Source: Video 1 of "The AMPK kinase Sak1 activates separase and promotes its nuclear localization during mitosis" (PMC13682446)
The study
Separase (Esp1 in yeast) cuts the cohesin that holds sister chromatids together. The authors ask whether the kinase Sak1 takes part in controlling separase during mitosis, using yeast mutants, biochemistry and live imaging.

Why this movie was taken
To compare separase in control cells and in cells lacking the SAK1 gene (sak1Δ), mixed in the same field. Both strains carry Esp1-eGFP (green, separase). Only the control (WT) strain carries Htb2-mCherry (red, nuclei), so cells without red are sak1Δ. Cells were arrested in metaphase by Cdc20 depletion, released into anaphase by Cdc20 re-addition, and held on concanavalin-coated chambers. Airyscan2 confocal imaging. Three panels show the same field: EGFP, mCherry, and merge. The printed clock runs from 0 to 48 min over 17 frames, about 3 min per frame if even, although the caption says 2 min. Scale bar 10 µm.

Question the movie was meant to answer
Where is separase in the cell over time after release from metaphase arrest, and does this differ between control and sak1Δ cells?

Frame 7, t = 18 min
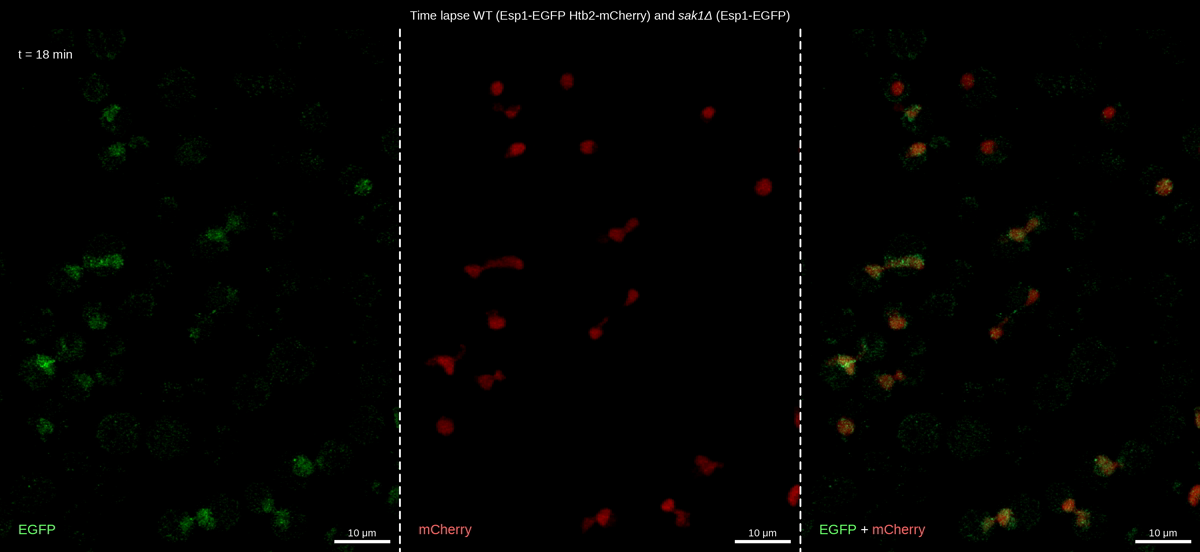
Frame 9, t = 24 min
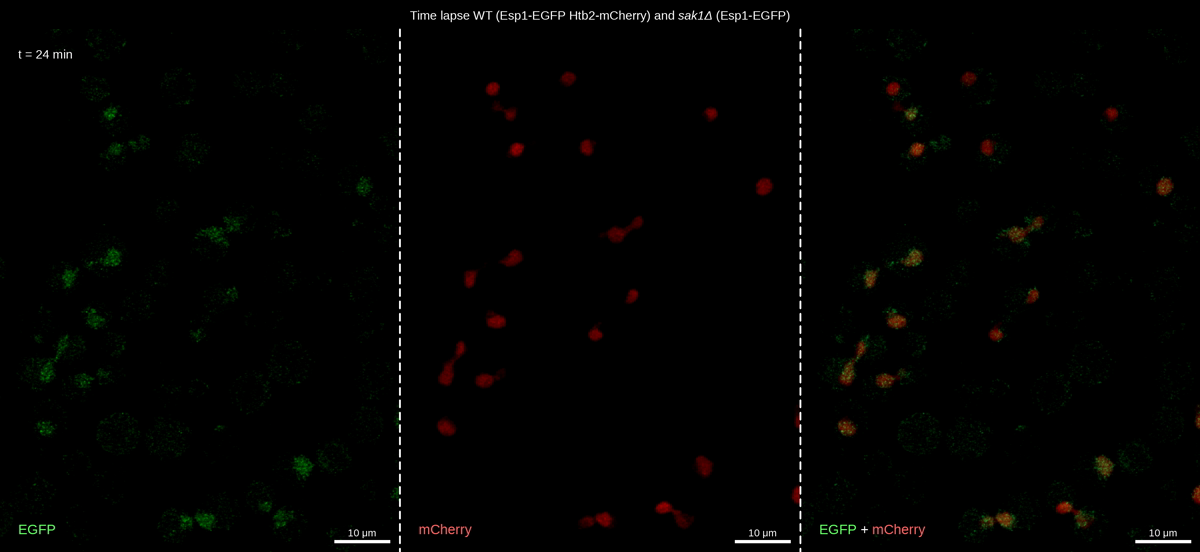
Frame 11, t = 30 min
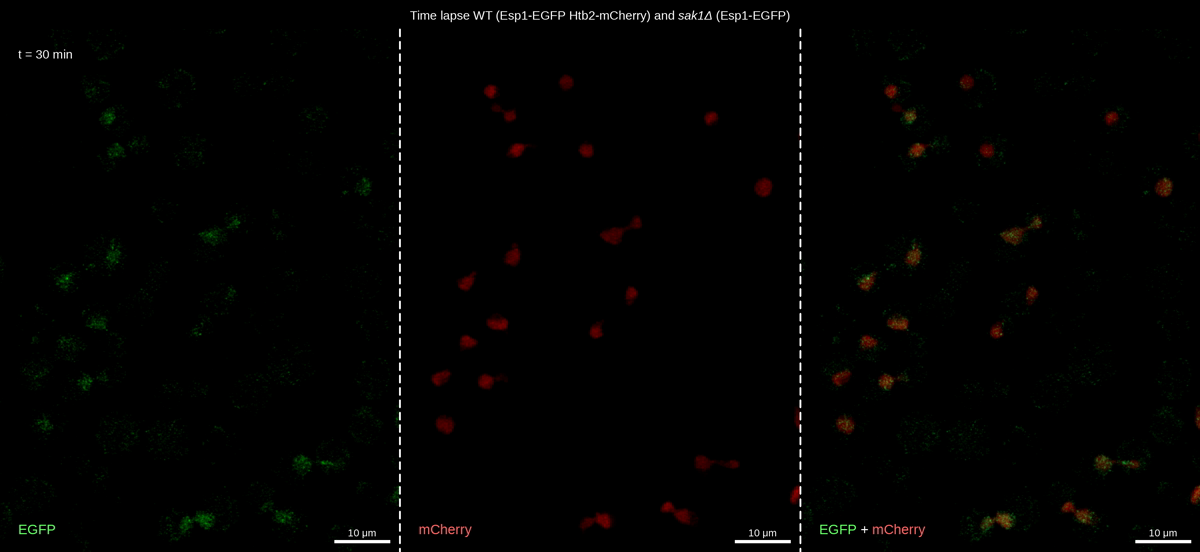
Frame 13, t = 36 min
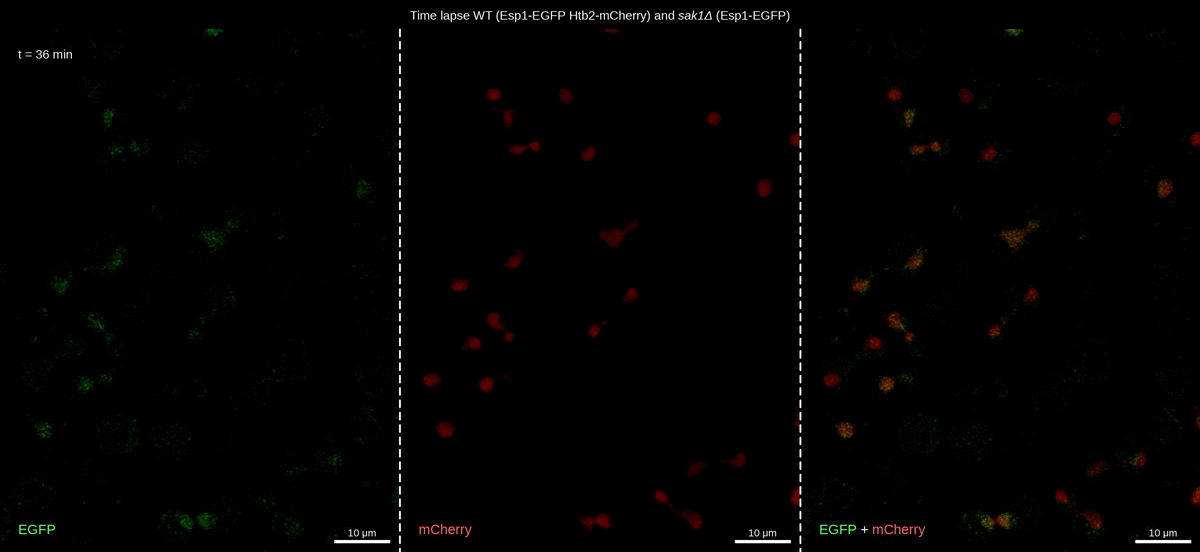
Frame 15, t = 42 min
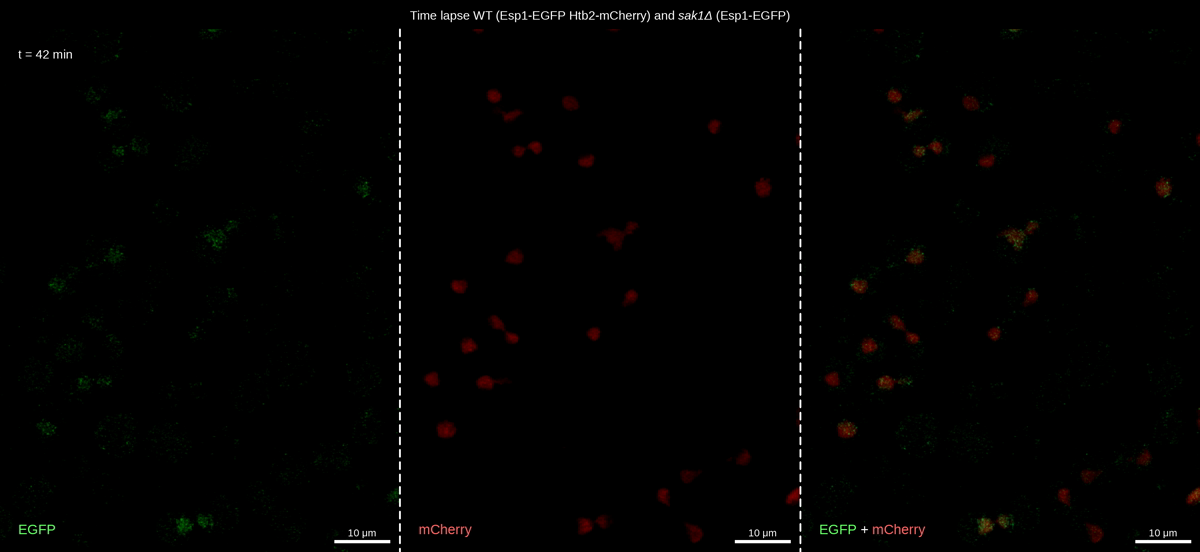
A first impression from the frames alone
Two fates for Esp1 after segregation: abrupt loss in some control cells, about 30 min of retention in another. Seen: the lower-right nuclei lose more than half their Esp1 between 33 and 36 min, as their chromatin separates, and the pronged nucleus falls to about a quarter of its 18 min level by 30 min. The left pair stretches abruptly at 18 min and widens to about 12 µm by 48 min, yet keeps Esp1 on both masses. Known: securin inhibits Esp1 and also helps bring it to the nucleus. Inference: nuclear Esp1 loss may report how completely securin is destroyed, so the left cell may have freed enough separase to segregate while much securin remained, or its export or turnover of Esp1 was delayed. Its separation could also be abnormal and not a normal Cdc20-driven anaphase. The lower-right Htb2 signal also dims, so focus may exaggerate the drop there.

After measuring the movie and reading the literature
One dividing yeast cell keeps nuclear separase
Of five control yeast cells seen pulling their chromosomes apart in this movie, four emptied separase from their nuclei within minutes of stretching or dividing, but one separated into two equal chromosome masses and still held separase in both at the end, about 30 printed minutes later.

The cause cannot be tested here: nothing in these movies marks securin, the spindle or mitotic exit. What can be tested is whether one control cell breaks the paper's rule that separase (Esp1) fills the nucleus in metaphase and early anaphase and fades in late anaphase.

Five control cells segregate during Video 1. Four lose nuclear Esp1. In the two lower-right pairs it falls by about 65% between 33 and 36 min while histone in the same masks falls about 7%, so focus is not the cause, although red dims later. The pronged cell's pair drops to 0.15 of its pre-split level, the green becoming diffuse in both cell bodies. The middle-left cell loses it at about 42 min.

The fifth, at left, stretches between 15 and 18 min. Its two masses carry near-equal histone and reach 11.7 µm. Raw Esp1 falls from 52 to 18, but undivided nuclei fade by about half over frames 8 to 17. Corrected, it goes from 42 to 33, with an uncertainty of roughly 26 to 49 at the end; the losing cells end at 5 to 14. The nucleus-to-cytoplasm ratio does not help everywhere: the middle-left losing cell ends as high as the left cell.

In Video 2, with the same control strain and release, 16 of 16 measurable pairs fell to 0.26 or less within four to five frames; the left cell was at 0.42. Some pairs in the G1-release Videos 4 and 5 have ratios as high as the left cell's, with bright cytoplasm and perhaps a new cycle, so those movies neither repeat nor exclude the exception.

I favour a cell stalled or delayed before the clearing step, at about 40%. An Esp1 thread persists between its masses, and another pair stays fixed near 9 µm with Esp1, though that pair's start was unseen and its end overlaps the losing cells. Against this, losing cells cleared Esp1 at only 3.7 to 7.8 µm, and the left cell kept widening. Residual securin is nearly as plausible: pds1Δ nuclei hold little Esp1, and long arrests can accumulate Pds1, but the equally bright pronged cell lost its Esp1.

"Two fates" therefore means the reported fate plus one exception. The paper reports the first; I found the second in no text I read, but Fig. 6 could not be viewed and its trajectories might include such cells. Tagged Pds1 and a spindle marker beside Esp1, in z-stacks, would decide it.

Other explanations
1. Incomplete securin destruction with enough separase freed (first reader), about 30%. For: the left cell had the brightest nuclear Esp1 of the boxes at frame 1 (111); pds1Δ nuclei hold little Esp1. In another study long arrests accumulate Pds1, and some of those cells still divide symmetrically, after Pds1 falls. Against: excess Pds1 there was tied to delayed or missed divisions; the pronged cell was about as bright at frame 7 (56 vs 52) and lost Esp1. Needs tagged Pds1; cannot be run here.
2. Delayed export or turnover of Esp1 with otherwise normal exit, about 15%. Not separable here.
3. Abnormal stretch, not a normal Cdc20-driven anaphase, about 10%. For: the nucleus was lobed and shifted through the neck before 18 min. Against: near-equal, stable masses. No centromere marker.
4. Focus, bleaching or display, about 5%. Against: red barely changes at the drop. For: red later dims in the lower-right cells (frames 14 to 16), so their final values are exaggerated.

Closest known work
Nearest: PMC13682446 (source, opened). Same: nuclear Esp1 falls in late anaphase in control cells. Left as new: one control cell that segregates equally without that fall.
PMC13726689 (opened): long G2/M arrests accumulate Pds1, slower to degrade, with delayed or missed nuclear divisions, though some cells divide symmetrically. Differs: DNA damage, and no Esp1 imaging in the passages read.
PMC10760073 (opened): in worm meiosis non-degradable securin impairs segregation while separase still reaches and stays on the anaphase spindle. Differs: organism, meiosis, severe segregation defects.
PMC5880407 (passages opened): states that securin promotes separase nuclear localisation and spindle loading, citing Agarwal 2002 and Jensen 2001; no single-cell Esp1 loss found. Those two papers were not opened.

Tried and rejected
Focus as cause of the 33 to 36 min drop: rejected (Htb2 -7%, Esp1 about -65%). Bleaching: large; undivided nuclei fall to about half over frames 8 to 17, so most of the left cell's fade is bleaching. Starting abundance alone: unlikely, since the pronged cell matched at frame 7, although the left cell was brightest at frame 1. Unequal chromatin: rejected. Nucleus/cytoplasm ratio as discriminator: fails for the middle-left cell. Video 2 bright late nucleus: a budded cell that never divided. Video 5 pair: equivocal. The pronged box includes a neighbour nucleus, so the tracked pair was used. Cross-movie ratios were not bleach-corrected. Not run: securin, spindle, exit or z-stack tests, which these files cannot give.

